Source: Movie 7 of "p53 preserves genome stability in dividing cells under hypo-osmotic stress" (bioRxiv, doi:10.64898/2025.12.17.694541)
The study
The authors keep cells in diluted, hypo-osmotic medium or in matched iso-osmotic medium (Iso, 1:1 medium:PBS), film them for days, and examine cell division, nuclear size and the activity of p53. They also use drugs under Iso conditions to act on the nucleus without osmotic stress.

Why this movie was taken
It is the drug-treated case labelled Iso+CB. RPE-1 cells (hTERT-immortalized, non-transformed human line) are in Iso medium with 0.5 µM CB-6644 (CB), an inhibitor of the RUVBL1/2 complex, which is known to be needed for chromatin decondensation at mitotic exit. Cells sit on a circular fibronectin-coated micropattern (8000 µm²) so that a single cell and any progeny can be followed. Top panel: phase contrast with H2B-mScarlet (red, chromatin/nucleus). Bottom panel: p53RE (green), a p53 activity reporter in which a p53 response element from the p21 promoter drives a nuclear-targeted mNeonGreen with a degron. One image every 10 min for 72 h; clock printed as h:min:s. Scale bar 50 µm.

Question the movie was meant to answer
Under this drug, what happens over time to the cell, to the size of its nucleus or nuclei, and to the p53 reporter signal?

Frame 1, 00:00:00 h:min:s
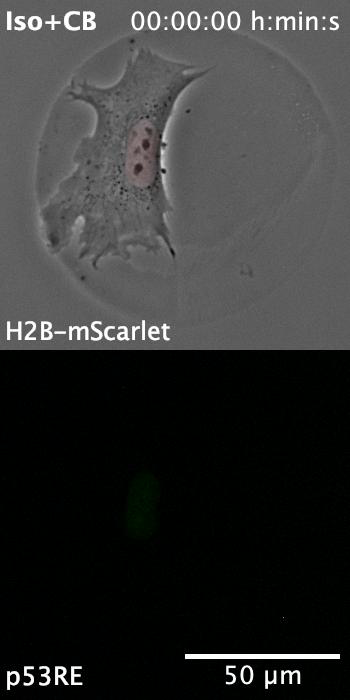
A single RPE-1 cell in interphase is spread across part of its fibronectin island, the starting point for asking whether interfering with the nucleus alone can engage p53 without osmotic stress. Its concave edges bow between pointed adhesion sites, as expected of a contractile cell pulling on a few anchor points, and much of the island is still free for spreading or for daughters.

H2B-mScarlet fills one smooth, elongated nucleus, roughly 10 by 22 µm, with no condensed chromosomes. The several phase-dense nucleoli inside it also fit interphase, though not a particular cell-cycle stage.

Normally, chromatin compacts for mitosis, then decondenses as the daughter nuclei re-form, import proteins and expand. RUVBL1/2 is known to be needed for that decondensation, so CB-6644 could leave post-mitotic nuclei small. These ATPases also serve chromatin remodelling and the assembly of other complexes, so the drug may affect p53, growth or survival by other routes.

The p53 reporter is barely above background but already nuclear, which suggests low basal p53 transcriptional activity. Because its mNeonGreen carries a degron, later changes should follow p53 output fairly closely, with a delay for expression and fluorophore maturation. The nucleus provides the size baseline for this cell; no drug effect can be judged yet.

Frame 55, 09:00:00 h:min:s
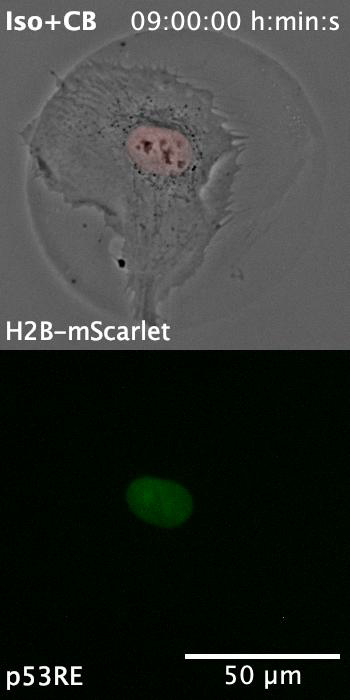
The cell has spent nine hours crawling around its island, repeatedly extending broad lamellae and drawing in long, thin tails, so adhesion and actomyosin contractility still work under CB-6644. It remains one cell with one nucleus and no sign of division.

That nucleus has broadened from about 11 to 15 µm at nearly unchanged length, roughly 40% more projected area. The widening is not steady: the nucleus broadens to 13–14 µm by 2.5 h, narrows to 10–12 µm at 3–4 h when a taut cell edge runs beside it, and reaches its full width only between 8 and 9 h in a well-spread cell. Flattening therefore probably adds to ordinary interphase growth; volume is not measured.

The p53 reporter is now clearly brighter, suggesting rising p53 output before any mitotic exit in this record. Failed decondensation during filming therefore cannot explain it, though a division before filming or another RUVBL1/2 function could. The dips at 3.5, 4.5 and 7 h are shared by H2B-mScarlet and the background, so they are illumination changes, and the first frame is dim in the same way. Relative to H2B-mScarlet the reporter still roughly doubles by 9 h, so the rise is real but smaller than raw brightness suggests.

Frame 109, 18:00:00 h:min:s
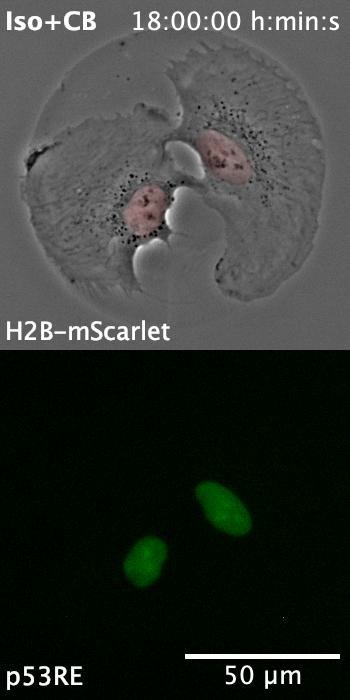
The cell completes a normal-looking division under CB-6644. At 12 h its nucleus has rounded and H2B-mScarlet is coarse and granular, as in prophase, with the reporter still confined. By 12.10 the cell is rounding, the chromosomes are condensed and the reporter has spread into the cytoplasm, so the envelope has broken down. Chromosomes line up in a metaphase plate at 12.20, and two chromosome sets sit in a cleaving cell at 12.30. Envelope breakdown to anaphase thus takes under half an hour, so the p53 pathway known to sense prolonged mitosis (PMC11821534) has little reason to fire. No lagging chromosome or micronucleus is visible at this sampling.

By 12.50 the spreading daughters have rebuilt nuclei that again concentrate the reporter, so import works. A thin strand, perhaps the cytokinetic bridge, joins them until about 14 h. Their nuclei expand from roughly 80–90 µm² to 205–210 µm² by 16.20, then settle at about 155–195 µm² by 18 h, against about 260 µm² in the mother at 9 h. Decondensation is therefore not blocked: untreated daughters in the paper's Iso movie cover only about 145 µm² at a similar age. Shape changes alter projected area, so a partial defect remains possible.

The reporter dims as the nuclei flatten at 15 h, then rises modestly in both by 18 h. Relative to H2B-mScarlet it climbs clearly in one daughter and barely in the other, so only one shows convincing new p53 output so far.

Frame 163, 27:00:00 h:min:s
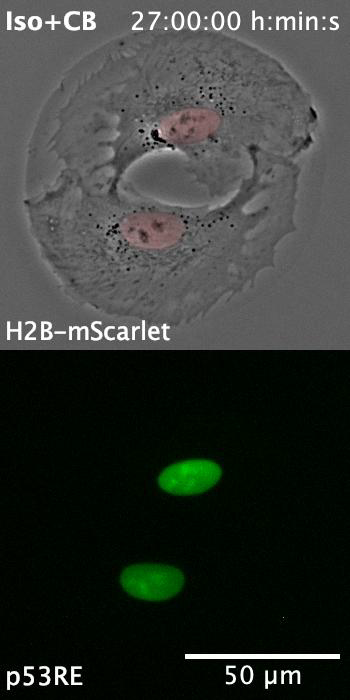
The two daughters chase each other clockwise around the island, making roughly one and a half turns between 19.5 and 27 h. Paired cells on adhesive discs are known to circulate like this; each probably keeps its front-rear polarity, with confinement turning migration into rotation. Adhesion and motility therefore remain robust under CB-6644.

Neither daughter divides, and their nuclei barely grow overall. At 27 h they cover roughly 175 and 195 µm², no more than at 16–18 h and still below the mother at 9 h. This plateau makes restricted nuclear expansion more plausible, though shape, volume and cell-cycle stage remain confounders. The restriction, if real, acts late, since the first hours of expansion were brisk.

The p53 reporter now separates the sisters: it climbs persistently in one, while the other stays flat until about 21 h and then climbs steadily too, by roughly 60%. At similar nuclear areas, and with neighbouring nuclei imaged together, unequal p53 output is more likely than illumination, and the difference persists when each reporter is compared with its own nucleus's H2B-mScarlet. A sustained post-mitotic increase is now well supported in both daughters, earlier and stronger in one.

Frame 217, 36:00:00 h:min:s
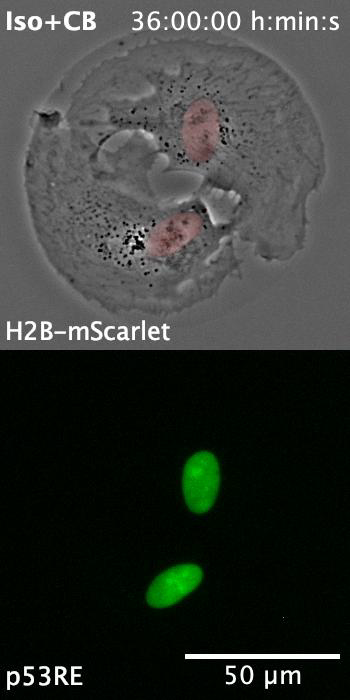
The sisters converge on a shared, raised level of p53 output without dividing. The dimmer one brightens from 27 to about 30 h and then fluctuates around that level; the brighter one peaks around 31–32 h and slips, leaving only a small gap at 36 h. A general dimming near 34 h contributes, but the gap also closes relative to H2B-mScarlet. Because the degron should keep removing old reporter, holding this signal implies continued synthesis. The earlier difference now looks largely like a difference in timing or pace rather than two lasting fates.

Their nuclei remain near 165–175 and 190–195 µm², with no net growth, about 23.5 h after division. In the paper's untreated Iso movie, sisters divide again after about 15–17 h, their nuclei having grown to roughly 190–250 µm², so these cells are already overdue. This fits p53–p21 holding them before S phase, but p21 is not measured. Total H2B-mScarlet per nucleus has risen by about half since division, so the stage at which they stall is open. A slow cycle or p53-independent loss of RUVBL1/2 function remains possible.

Both cells still circulate clockwise, about another one and a half turns but about a fifth more slowly, so the lack of nuclear growth is not general failure.

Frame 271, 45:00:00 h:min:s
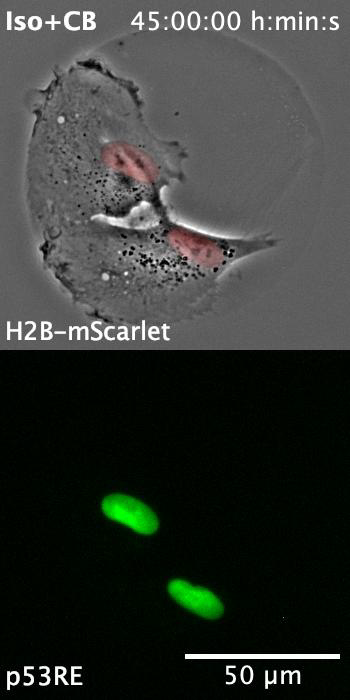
The sisters keep circulating clockwise, nearly two turns, without dividing roughly 32 h after the previous mitosis. This lengthening interphase strengthens the case for a delay or arrest, though neither its cause nor its permanence is established. From about 39 to 42 h they draw in, pack together and leave more than a third of the island bare, dragging thin tails, so spreading has decreased while polarised migration persists.

Less spreading probably lets the nuclei narrow and thicken: at nearly unchanged length, their projected areas fall to roughly 130–155 µm² from 165–195 µm² at 36 h. Indentations come and go, and one nucleus crumples briefly at 37.5 h beside a drawn-in cell edge; both nuclei look smooth again at 43.5 h. Such reversibility fits mechanical deformation better than progressive shrinkage, and volume is unknown.

The p53 reporter stays high in both cells, and the sister that lagged earlier is now slightly the brighter. H2B-mScarlet brightens along with the reporter in the compact nuclei, and the total reporter per nucleus hardly changes, so the brighter signal need not mean more p53 output. Sustained activity is the safer reading.

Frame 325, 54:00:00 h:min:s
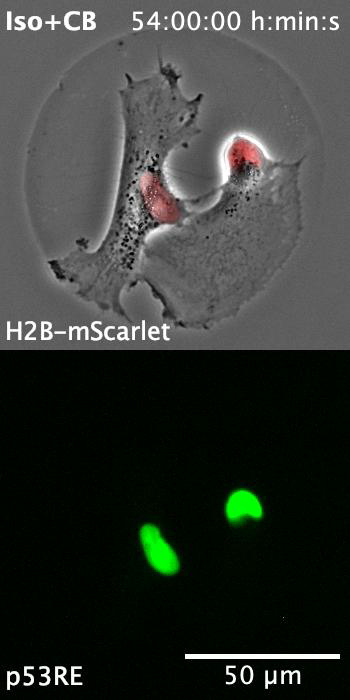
The sisters' nuclei fold and compact while both cells stay undivided, about 41 h after mitosis. Mostly oval until 48 h, one is bent by 48.20 and both are pinched or bent by 49.30. One is a narrow rod at 51 h and an oval again at 52.30; the other stays bent, ending as a crescent. They now project only about 120 and 85–90 µm².

The crescent nucleus sits in a thick, phase-bright bulge at the cell's drawn-in edge, its hollow facing clustered granules. Loss of spreading and pressure from perinuclear organelles or cytoskeleton probably deform it, though weakened chromatin or lamina could contribute. H2B-mScarlet shows no chromosomes or fragments, and the reporter stays nuclear, arguing against mitosis or overt apoptosis.

The p53 reporter brightens markedly and saturates in the most compact nuclei, but H2B-mScarlet brightens to about the same degree in the same nuclei. Where the reporter is least clipped, in the oval at about 52.50, its ratio to H2B is little changed from before the folding. Compaction therefore accounts for most of the brightening: p53 output is sustained, and a further rise, which clipping could hide, is not shown. Both cells still extend broad lamellae and relocate, so motility survives throughout.

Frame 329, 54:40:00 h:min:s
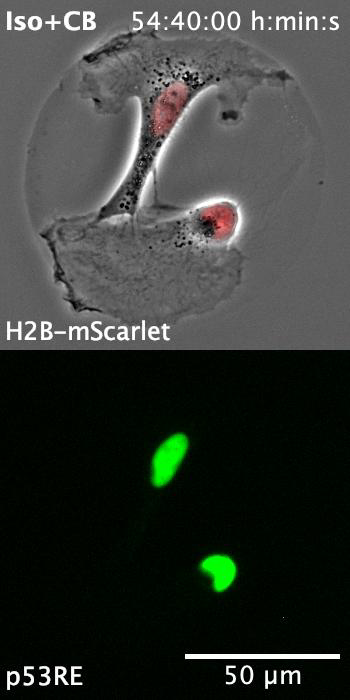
The sisters resume their clockwise chase in opposite arcs of the island, each led by a broad lamella, which shows that polarised migration persists alongside strong p53 output. The elongated cell pushes a narrow front to the island's rim by about 54.20, then fans out along it while its rear thins to a tail. Its nucleus travels nearly 30 µm in 40 min, probably carried forward by cytoskeletal forces. It narrows in the constricted cell body and broadens slightly at the base of the fan, so some of its shape change is plainly mechanical.

The other sister sweeps its lamella round the opposite rim, its crescent nucleus trailing in the phase-bright rear. The hollow turns with the granule cluster and keeps facing it, strengthening the case that perinuclear organelles or cytoskeleton indent this nucleus.

Reporter signal stays high and nuclear in both. The small brightness changes follow nuclear shape, and saturation in the crescent hides any further rise, so no new p53 change is established.

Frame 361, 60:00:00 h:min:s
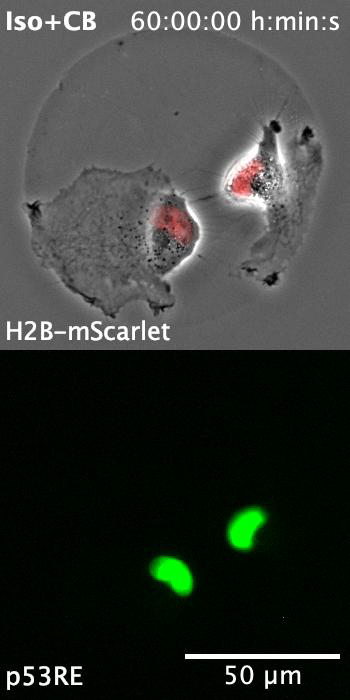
The sisters swap nuclear shapes while still circling clockwise, by a little over one turn, so the folding is not a fixed defect of one nucleus. The formerly crescent-shaped one stays bent and small until about 58.10, then opens into a longer bean by 59.10 as its cell flattens, and bends again by 60 h. Its sister's elongated nucleus shortens as its cell rounds up around it and becomes a crescent, with the hollow once more facing the granule cluster. Both now project only roughly 95–105 µm². This strengthens the case for deformation by cell shape and perinuclear contents, although softened chromatin or lamina under CB-6644 could make the nuclei easier to bend.

Neither cell divides, now about 47 h after mitosis, which further supports a prolonged arrest. The p53 reporter stays nuclear and near saturation, even in the reopened nucleus, so output remains high rather than merely looking high through compaction. Any further rise is hidden. Continued lamellar spreading argues that both cells remain viable.

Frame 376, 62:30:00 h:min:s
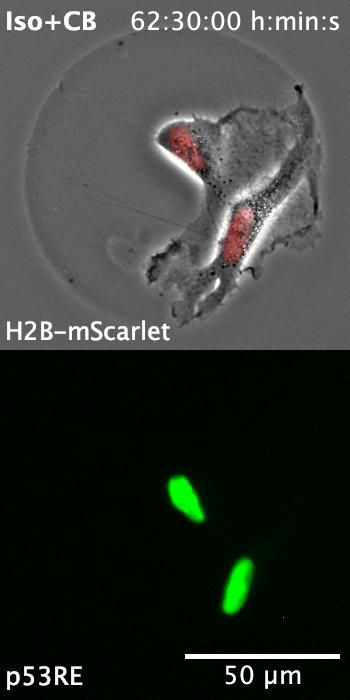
The sisters break their steady clockwise circulation because one of them reverses. It first pushes its front round the island, dragging a long tail, until by 60.50 it touches its sister's rear. By 61.40 it has exchanged poles, with new lamellae where the tail had been and a tail trailing the other way, and its nucleus drifts back with it. Contact inhibition of locomotion, known from other motile cells, could explain this. The other sister keeps going clockwise, a little over half a turn, over the far rim until its lamella meets the reversed cell around 62 h, which by 62.30 is stretched between competing protrusions.

Both crescents straighten as the cells elongate, one within 20 min, while shallow indentations come and go. That supports reversible deformation over permanent collapse. Projected areas are now about 105–130 µm², only modestly above the folded state, so unbending has not restored nuclear size.

Neither cell divides about 50 h after mitosis, and the p53 reporter stays nuclear and near saturation, indicating sustained output in cells still able to repolarise.

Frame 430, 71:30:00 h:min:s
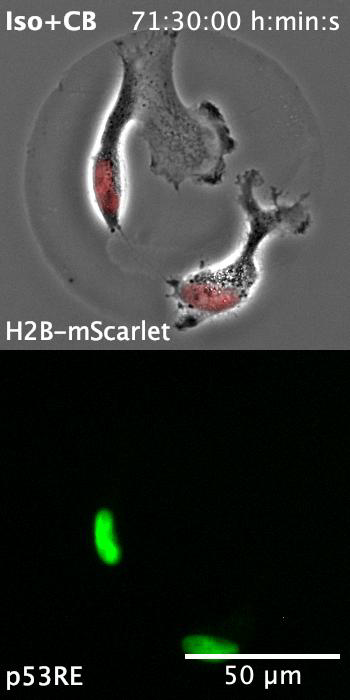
The sisters collide and change places, and p53 output then drops in one of them. From 62.50 to 64 h their nuclei pass side by side; the granule-rich cell stays tethered to the far rim by a long, thin tail, then reverses, and the two separate in opposite directions by 64.20.

The reporter falls in both by 64 h, but H2B-mScarlet and the background dip too, so much of the shared drop is optical. By 68 h H2B has recovered in both. In the granule-poor sister the reporter recovers with it. In the granule-rich sister the reporter stays at roughly half its earlier ratio to H2B, a loss that developed between about 62.30 and 66 h. Since the degron clears old reporter within hours, its synthesis has probably slowed and then steadied at a lower, still substantial level; fluctuating p53 activity or weaker gene expression under CB-6644 could each do this. This is the sister whose reporter rose first after mitosis, so the late drop reverses the early order.

The brighter sister completes about one clockwise turn after 65.30. The granule-rich one makes little net progress: it follows that direction until about 69 h, then sends its lamella the opposite way. The brighter nucleus is notched at 64 and 67 h, a smooth oval at 68.30 and curved again at 71.30, so folding stays reversible.

Areas are about 75–135 µm², and neither cell divides some 59 h after mitosis, supporting prolonged arrest with small nuclei. Within one lineage, the link between nuclear size and p53 remains correlative.

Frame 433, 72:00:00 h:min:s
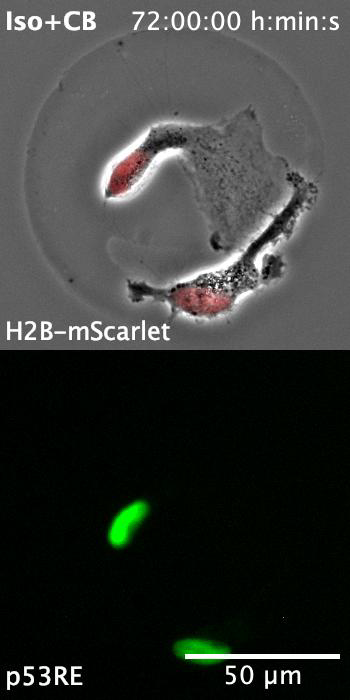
The sisters end the recording still undivided, about 59.5 h after mitosis, with migration machinery that works. The cell with the brighter p53 reporter lets go of the rim behind its lamella by 71.50, and the lamella sweeps clockwise to meet its granule-rich sister's front. Its nucleus and tail swing after it, probably pulled by tension through the cell body. The granule-rich cell's forked front narrows to a thin arm as contact builds, while a small protrusion grows from its opposite end. This may be the start of another contact-driven reversal, but it has not repolarised.

The nuclei cover about 100 and 125 µm², against about 260 µm² in the mother at 9 h. The p53 reporter keeps its unequal levels, substantial in both, and the larger nucleus is the dimmer one.

Overall, under CB-6644 one rapid division gives two motile, apparently arrested cells with small, deformable nuclei and prolonged p53 output. Because the reporter rose before that division, failed decondensation at that mitotic exit cannot be its only trigger.

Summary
Chromatin normally decondenses as daughter nuclei re-form and expand after mitosis, which needs RuvB-like ATPases (PMC7052122), and p53 can halt the cycle through targets such as p21. Under CB-6644, one motile RPE-1 cell enlarges its nucleus to about 260 µm² by 9 h while its p53 reporter roughly doubles relative to H2B-mScarlet. It divides quickly, with envelope breakdown at 12.10 and anaphase by 12.30. Both daughters rebuild import-competent nuclei that expand to about 205–210 µm² by 16.20, settle, and then stay near 165–205 µm² until about 36 h. They circulate around the island without dividing again. The p53 reporter rises sooner in one sister, but both are high by 36 h. From about 39–42 h the cells spread less, and their nuclei narrow and, from about 48.20, fold, reaching about 85–120 µm² at 54 h. The reporter then approaches saturation, largely because compact nuclei concentrate it, as they do H2B. Between about 62.30 and 66 h it falls by about half relative to H2B in one sister. At 72 h both cells are still motile and undivided, about 59.5 h after mitosis, with nuclei near 100 and 125 µm².

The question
The movie answers this partly. It shows clearly that the cell divides once and that its two daughters then stay undivided, with small nuclei and prolonged p53 reporter activity. Compare the single dim nucleus at 1.5 h (the 0 h frame is underlit) with the two brighter ones at 27 h, the compact, saturated nuclei at 54 and 60 h, and the unequal but persistent signals at 72 h. The paper's untreated Iso movie differs: that cell divides at nearly the same time, its daughters' nuclei keep growing to roughly 190–250 µm² and divide again after about 15–17 h, and more than a dozen cells fill the island by 72 h. Its reporter stays barely visible until the island crowds after about 50 h, if the two movies are displayed alike.

Permanent arrest and nuclear volume are not shown: reduced spreading lowers projected area, and compaction brightens the reporter. Causality is also open. The reporter rose before the division, so failed decondensation at that mitotic exit cannot be its only trigger. The daughters' early expansion was at least as fast as in the Iso movie, so what this lineage lacks is later growth; a decondensation defect is not directly seen. A delayed mitosis is not the cause either. This is one lineage per condition.

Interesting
1. The nuclei fold reversibly from about 48.20 onward, with hollows facing granule clusters. Mechanical indentation is likely; softened chromatin or lamina is a guess. Imaging lamin, microtubules and lysosomes, measuring stiffness, and relaxing actomyosin or microtubules would test this.

2. p53 output differs between sisters, first in timing (about 17–33 h), then in level (after about 62.30). The sister that rises first is the granule-rich one, and it is also the one that later drops. The differences are fairly secure because H2B in the same nuclei does not show them; their cause is not. They could reflect p53 pulses, unequal inherited damage, or declining gene expression. Tagged p53, a DNA-damage marker and a constitutive reporter with the same degron, followed across many sister pairs, would separate these.

3. Total H2B-mScarlet per nucleus rises by about half between division and 36 h without nuclear growth or mitosis, so where in the cycle the sisters stop is uncertain. They may be held in G1 while the label accumulates, or may have begun S phase. Confidence is low, since illumination varies. FUCCI or PCNA reporters and DNA content at the end would decide. The dark perinuclear granules are a weaker clue: they are present by 18 h, while the cells are well spread, and also appear in the Iso, Hypo and importazole movies, so they are not specific to CB-6644.

